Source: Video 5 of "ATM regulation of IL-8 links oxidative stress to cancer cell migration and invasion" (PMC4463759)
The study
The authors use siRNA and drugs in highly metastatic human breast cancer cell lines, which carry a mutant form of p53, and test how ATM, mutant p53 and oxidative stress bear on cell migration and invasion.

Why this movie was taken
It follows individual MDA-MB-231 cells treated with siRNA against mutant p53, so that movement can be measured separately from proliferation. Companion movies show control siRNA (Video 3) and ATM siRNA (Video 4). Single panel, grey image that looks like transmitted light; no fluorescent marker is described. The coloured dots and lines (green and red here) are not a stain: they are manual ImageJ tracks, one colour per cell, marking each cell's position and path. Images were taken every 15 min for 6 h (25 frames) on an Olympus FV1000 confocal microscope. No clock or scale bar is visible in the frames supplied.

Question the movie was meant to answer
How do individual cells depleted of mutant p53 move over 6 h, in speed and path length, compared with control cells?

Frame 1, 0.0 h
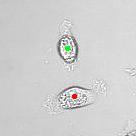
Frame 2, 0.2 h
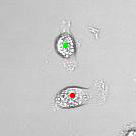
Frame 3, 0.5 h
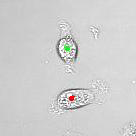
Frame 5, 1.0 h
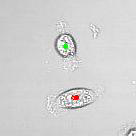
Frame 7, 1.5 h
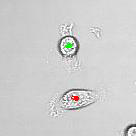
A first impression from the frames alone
The upper cell's body shuttles along its axis, often reversing at every frame, as if oscillating near the sampling limit. Seen: the body moves away at 0.2 h, back at 0.5 h and away at 0.8 h. It is nearer the neighbour at 2.0, 2.5 and 3.0 h and farther at 2.2, 2.8 and 3.2 h. The far sheet also alternates: strong at 0.0, 0.5, 1.0 and 1.5 h, weak at 0.2, 0.8 and 1.2 h. The outline moves with the mark while nearby specks stay put, so manual click error is not enough to explain it. The earlier notes treat these steps as unrelated reversals. Inference: a contractile or Rac/Rho pole-to-pole oscillator with an apparent period near 30 min. Because two frames per cycle is the sampling limit, the true rhythm may be faster and aliased, and the path length would then depend on the frame interval. Random jitter could also produce runs of alternation.

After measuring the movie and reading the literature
Cell body jostles back and forth, rhythm unproven
One nearly stationary cancer cell shifts its body by about 2 micrometres back and forth between two flat sheets, but in 25 pictures the reversals are too close to what random jostling would give to count as a rhythm.

The tests that would prove an oscillator, dense imaging and a Rho or Rac reporter in several cells, cannot be run on these files. What can be tested is whether one cell's movement is real and whether it is more regular than chance.

The upper cell hardly travels: its manual track is about 60 pixels long, yet it ends 5 pixels from its start. The movement is real. Outlines of the dark body rim show it jumping some 3.5 pixels, near 2 um, away, back and away in frames 1-4, and alternating again in frames 9-14. Both ends of the body move together, the manual dot agrees (r=0.89), and a static speck stays put to within 0.12 pixel in y. The far sheet is strong, weak, strong, weak through frames 1-7.

The rhythm is not established. Between frames 4 and 9 the body pauses, then drifts. A body that jostles around a centre and forgets its position within 15 min reverses about two-thirds of the time, with step correlation near -0.5. This cell gives 18 of 23 and -0.67, against 15.0 and -0.48 (p=0.12 and 0.09). No spectral peak is significant (p=0.61), and the strongest alternating window does not survive correction for choosing it (p=0.12). The sheet series looks shuffled, and where the body cannot hide the sheet the two are nearly unrelated.

Several results lean the other way: frames 1-14 (p=0.034), the manual dot (p=0.045 overall, 0.019 in frames 1-14), and an odd-even bias (p=0.03; window-corrected 0.043 for the outline, 0.06 for the dot). A strong metronome would have been caught, but one of amplitude 0.8 pixel would be missed about half the time. An intermittent rhythm therefore remains open.

None of 14 dot tracks in four companion movies shows excess alternation; one siATM outline is anticorrelated but does not alternate for long. There is no replicate of this treatment, so nothing can be tied to mutant p53.

Path length does depend on frame interval: 73, 34 and 18 pixels at 15, 30 and 60 min, but shuffled frames give 71, 36 and 20, so this follows from jostling alone.

The paper reports mean speed and path, with stills two hours apart. Back-and-forth non-migrating cells with two contractile sides, out-of-phase lamellipodia, and quasi-periodic MDA-MB-231 runs are published. Verdict: real in-place shuttling of a known kind in one cell; oscillator not shown.

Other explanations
(a) Intermittent oscillator, period near 30 min or faster and aliased: about 25%. For: the positive tests listed above; bipolar oscillations are published. Against: no significant spectral peak, the pause, sheet not locked to body, 0 of 14 tracks elsewhere. Power: a perfect 30-min alternation of amplitude 1.1 px or more within this SD would be caught by step correlation in 91% of simulations, one of 0.8 px in 47%, so a weak rhythm is not excluded. Aliased cycles of 5-8.5 min gave step correlation -0.14 to -0.17, unlike the data; 11 min gave -0.64, under my phase-noise assumption. Deciding tests (10-30 s imaging, reporters, inhibitors, control siRNA) cannot be run here.
(b) Manual click error as main cause: about 3%. Independent outlines reproduce the motion (r=0.89); step SD 2.35 px exceeds 1.34 px expected from 0.95 px error. Repeat blind tracking was not available.
(c) Stage shift or alternate-frame acquisition fault: about 2%. Speck SD 0.12 px, correlation 0.00; red track has no significant odd-even difference (x p=0.17, y p=0.95).
(d) Focus or rounding changes displacing the outline: about 5%. The rim thickens at frames 6-8, where position is quiet. Occlusion by the body does bias sheet area (r=0.58 falls to 0.17 in the uncovered zone).

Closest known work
PMC9395190 (opened), nearest: non-migrating cells 'moved back and forth along a constant central position', with contractile dipoles on both sides of the nucleus cycling at about 5-11 min. Same: back-and-forth motion about a centre with two active ends. Differs: fibroblasts in 3D matrix, dense sampling, myosin imaged; here one breast cancer cell on glass at 15 min, no proven period.
PMC5436877 (opened): model of melanoma cells classed as persistent, random, or oscillatory with two opposite lamellipodia out of phase, from Rac/Rho and adhesion feedback. Same: opposed sheets; the random class also fits here. Differs: post arrays, no p53.
PMC7153896 (opened): quasi-periodic pole-to-pole migration of MDA-MB-231 on 70-270 um lanes, every 10 min. Same cell line. Differs: runs between lane ends, far larger than 2 um.
PMC2858025 (opened): manual centroid error inflates speed, most in slow cells (2-410%). Differs: click error, not real body motion.
PMC10014943 (Rac/Rho mixed-mode oscillations) and PMC6858693 (distance depends on sampling in animal tracks): not opened, abstracts only.
Left as new: only that one mutant-p53-depleted MDA-MB-231 cell on glass does this at about 2 um.

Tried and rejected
Speck and debris templates for drift (a check used wrong positions; corrected). Debris rejected as reference: it changes shape and is absent from its place in frame 1. Sheet tip position poorly defined. Texture outlines include the sheets and are secondary. Dot detection is ambiguous where path and dot overlap. Odd-even p=0.001-0.002 for frames 9-21 was a window chosen by eye; the window-corrected values (0.043 outline, 0.06 dot) replace it. Path by interval: outline 73, 34, 18 px at 15, 30, 60 min, net 5 px; dots 60, 26, 13.5 px; shuffled frames give 71, 36, 20, so the fall is no evidence for an oscillator.

